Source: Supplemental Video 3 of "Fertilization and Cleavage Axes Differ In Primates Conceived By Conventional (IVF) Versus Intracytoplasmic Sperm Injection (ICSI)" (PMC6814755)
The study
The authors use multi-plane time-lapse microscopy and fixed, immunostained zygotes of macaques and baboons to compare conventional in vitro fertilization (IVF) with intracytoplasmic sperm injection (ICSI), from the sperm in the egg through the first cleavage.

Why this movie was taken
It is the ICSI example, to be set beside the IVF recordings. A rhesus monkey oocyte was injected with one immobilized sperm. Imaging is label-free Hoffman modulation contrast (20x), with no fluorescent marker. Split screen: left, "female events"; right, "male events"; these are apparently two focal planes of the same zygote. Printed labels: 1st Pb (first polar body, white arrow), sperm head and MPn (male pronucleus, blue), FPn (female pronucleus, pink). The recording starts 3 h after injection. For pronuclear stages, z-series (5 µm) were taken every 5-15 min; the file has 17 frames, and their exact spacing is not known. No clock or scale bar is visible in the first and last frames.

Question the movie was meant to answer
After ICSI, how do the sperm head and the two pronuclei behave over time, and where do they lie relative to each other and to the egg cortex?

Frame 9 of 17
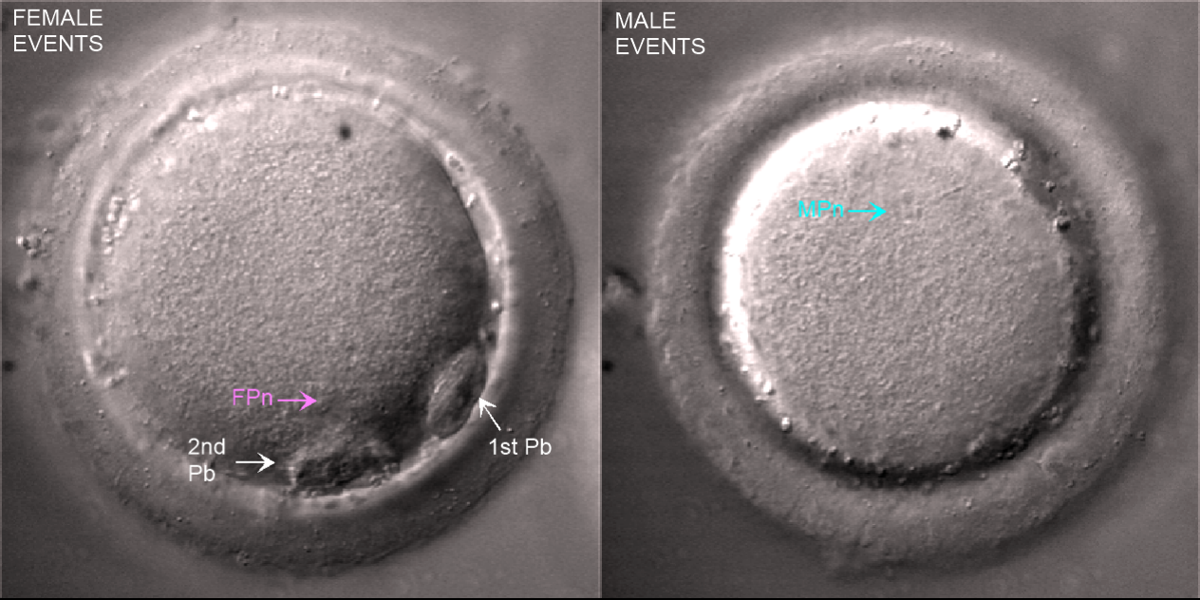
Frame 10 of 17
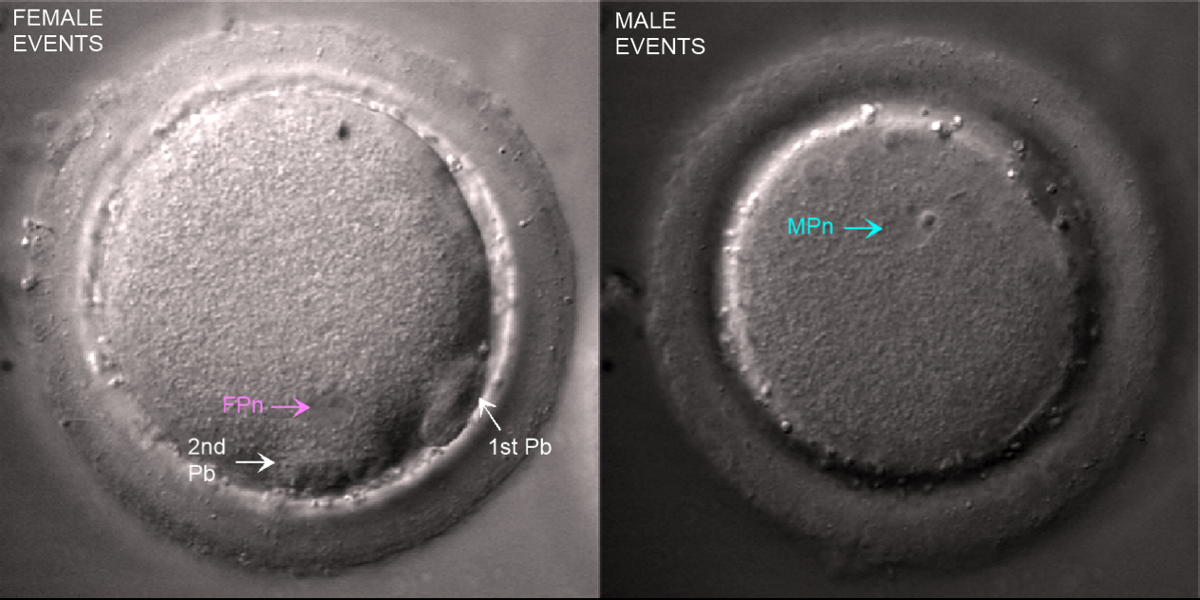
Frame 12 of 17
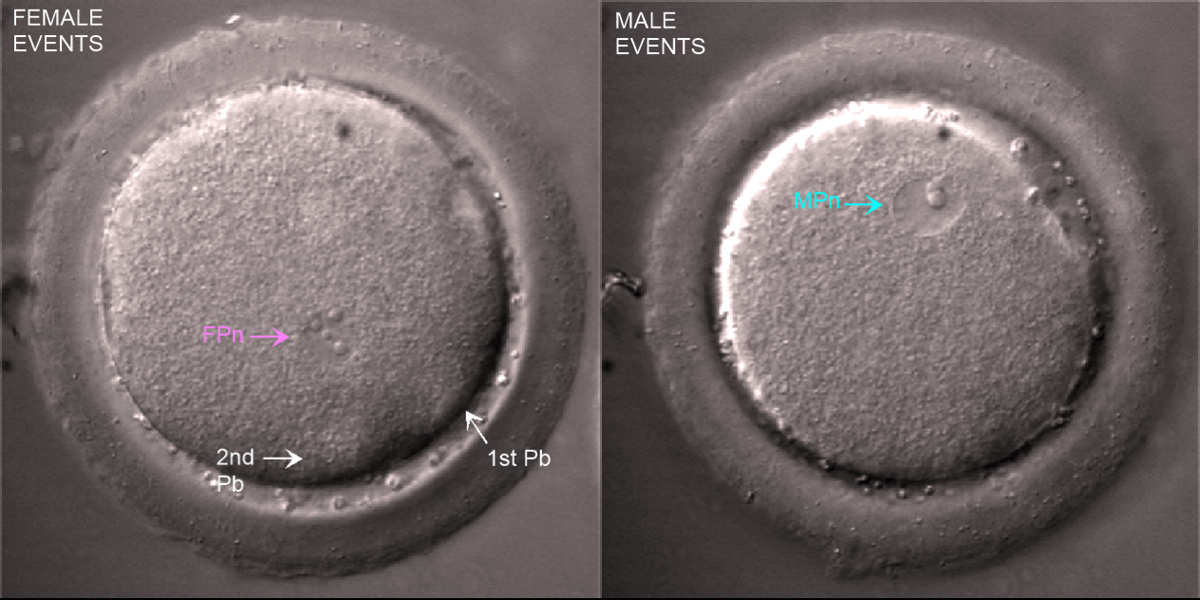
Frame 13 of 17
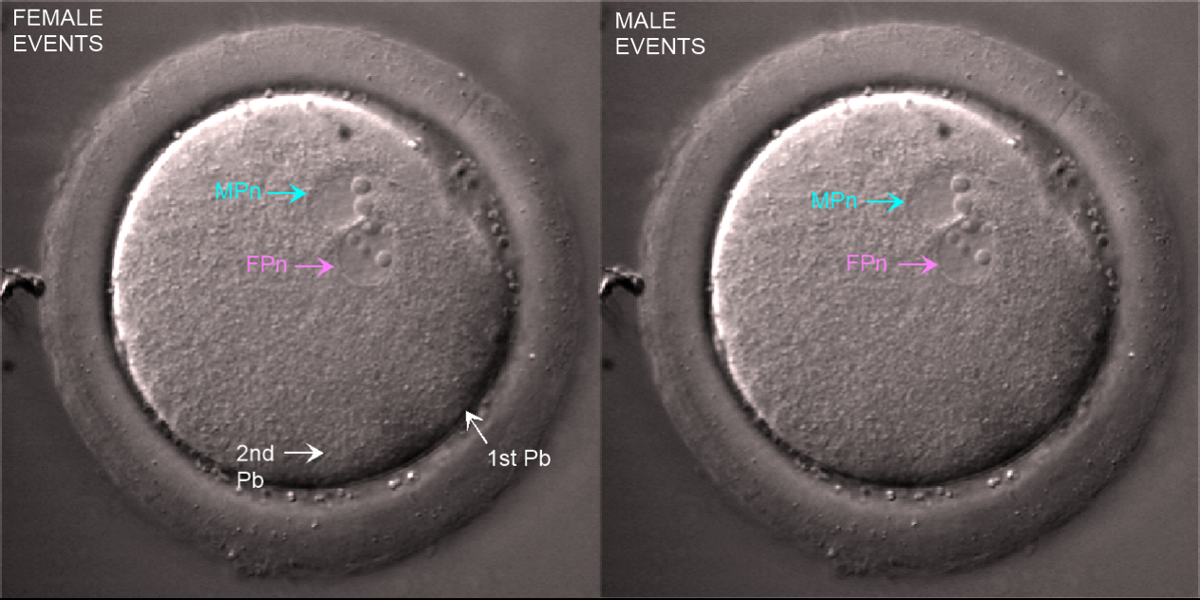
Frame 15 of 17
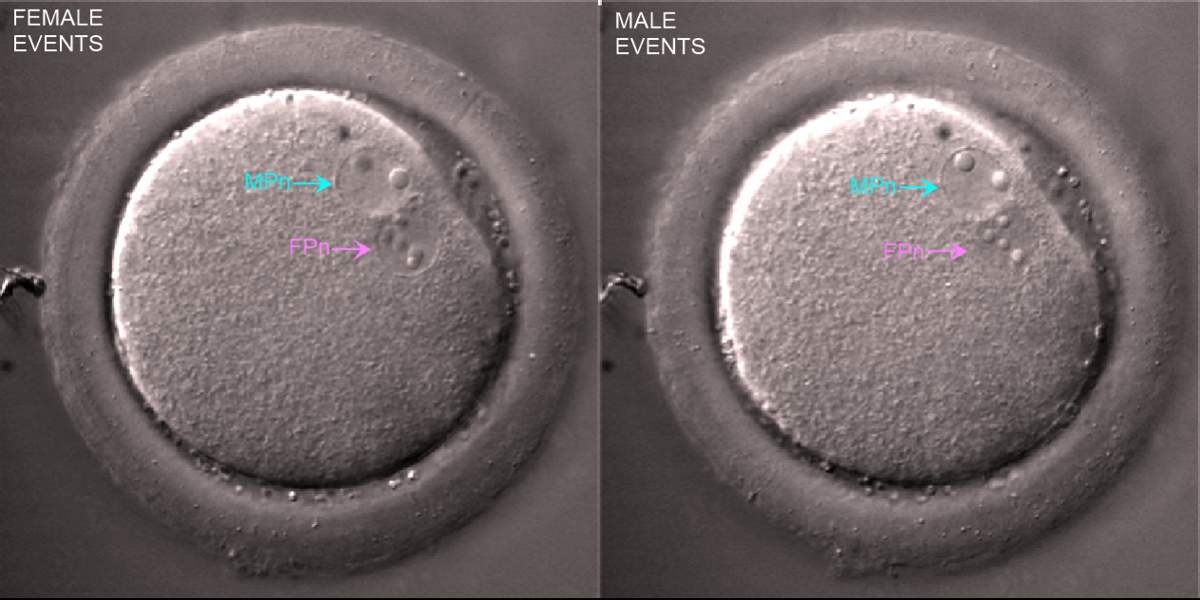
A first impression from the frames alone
The male pronucleus ends up close to where the sperm tail was last seen. Frames show: the short straight tail segment lies on the cortical side of the male label at frames 9-10, then is no longer visible. After the pronuclei meet, the pair moves outward. By frame 17 the male pronucleus covers, in projection, about the place the tail occupied at frames 9-10. Established: in most primates the sperm neck brings in the centriole that organizes the zygotic aster. Inference: the tail or neck complex may stay anchored in the peripheral ooplasm and later reel the joined pronuclei back to it, so the sperm's resting place would set the final eccentric position. The notes describe the outward move but do not connect it to the tail. The tail's depth is unknown and it is unseen during the move, so the match could be chance.

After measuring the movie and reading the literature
Sperm tail seems to shift with male pronucleus
In this one monkey egg the male pronucleus ends over the spot where the sperm tail was seen earlier, but the authors' own figure marks the tail further on at a later time, so the tail was probably moving too and not holding one fixed place.

Two needed tests could not be run: following the tail in depth, and locating it in the last three frames. What follows rests on one zygote seen in projection.

The first reader proposed that the sperm tail stays fixed in the outer cytoplasm and later draws the joined pronuclei back to itself. The starting picture is sound. In frames 9 and 10 a short straight line lies on the cortical side of the forming male pronucleus. By frame 17 the male pronucleus covers that spot in projection, and drift is too small to produce this.

The fixed place does not hold up. By hand-read rims the pronucleus covered the spot by frame 12, before the two pronuclei met, was nearest at frames 13-14, about 15 pixels from its centre, and then moved past, ending about 27 pixels away (the automatic fit agrees roughly). The disc is about 74 pixels wide. A move of the observed length in a random direction would leave the spot covered 22-40% of the time, and 59-83% if roughly outward. Ending as close as it did is less common, 6-38%. The overlap is therefore weak evidence.

The tail was probably not lost for good at frame 10. Figure 2 of the source paper shows this same zygote, with small arrows marking the axoneme in A3-A5 and A11. Those at 9 h 45 and 10 h 15 lie beyond the cortical side of the male pronucleus. In the matching frame 13 a faint streak lies where the arrow points, about 37 pixels from the earlier site, with a similar one in frame 14. Without the arrow the frame-13 streak would be no stronger than noise. Taken as the tail, it lies 45, 50 and 47 pixels from the pronuclear centre in frames 10, 13 and 14.

Two measurements go against simple travel together. The tail's step and the pronucleus's step differ by about 30 degrees, and the final pronuclear centre falls only about 12 pixels from the frame-13 streak. So a tail that settled late and was then overrun is not excluded.

A physical link is the authors' wording, 'attached incorporated sperm axoneme', not something I measured. Bovine work finds the axoneme beside the male pronucleus and later at a spindle pole. None of five other movies could test an anchor. In one IVF zygote the tail again lies on the side towards which the pair later moves, a weak lead from two cases; flow explains it equally well.

Verdict: the overlap is real, the anchor at the frame 9-10 site is not supported, and the tail beside the pronucleus is already marked in the source paper.

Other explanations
1. Tail or neck fixed at its frame 9-10 place, reeling the pair back (first reader). FOR: overlap at frame 17; chance figures of 6-83% do not exclude it. AGAINST: the tail marked at 10 h 15 lies about 37 px away; the MPn was nearest the old spot at frames 13-14 and moved past. About 4%.
2. Later anchor: the tail shifts until about frame 13-14, then stays while the MPn moves onto it. FOR: final MPn centre about 12-20 px from those streaks. AGAINST: between frames 13 and 14 the streak still moved about 9 px; no tail is seen or marked in frames 15-17 (Fig. 2 A6/A12 have no arrow). About 15%; not excluded.
3. The frame-13/14 streak is granularity or mis-marked. Its z values are near noise. About 15%. The first anchor idea would then be untested.
4. On cause, separate from the above: tail-side centrosome leads the move, pulled to the cortex. FOR: tail on the side moved towards in 2 zygotes (this one, and Fig. 1B IVF); the authors speculate that centrosomal microtubules drive cortical positioning. AGAINST: chosen after the fact; the paper places duplicated centrosomes between the pronuclei by late interphase.
5. On cause: cytoplasmic flow or shape change carries everything. The authors invoke streaming; I measured no flow. Not separable from 4.
6. Focus change can explain the blank frames 11-12, but not a 39 px move of the MPn between frames 13 and 17 with the zona steady to about 5 px.

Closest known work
PMC6814755 (source, opened): same zygote; marks the tail beside the MPn through apposition and proposes centrosome-driven cortical positioning; no measurement of tail against final site found. PMC5992222 (passages opened): bovine zygotes, axoneme with centrioles at its base near the male pronucleus, later at one spindle pole; fixed material, other species, no position test. PMC6781795 (passages opened): review of human sperm centrioles; no tail-anchor claim in passages read. PMC7072840, PMC8563290 (search openings only, not opened). Left as new: only the pixel distances here, in one zygote.

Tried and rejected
Automatic circle fitting locked on too small a circle in frames 11-15 (radius 26-29 against a visible rim near 37); rim centres were read by hand and the fit kept as a check. Its nearest frame is 14, the hand reading's is 13. The line filter finds the tail in frames 9-10 but also responds to pronuclear rims and nucleoli at the old site in frames 13-14, so it cannot show whether a tail remained there. Left panel as a second plane: no tail seen in frames 10-12, nearly the same image as the right in 13-14. Drift as the cause of the overlap: at most about 5 px, rejected. Frames 15-17: no tail identified. Not possible: 3-D tracking, as the z-series are not supplied.

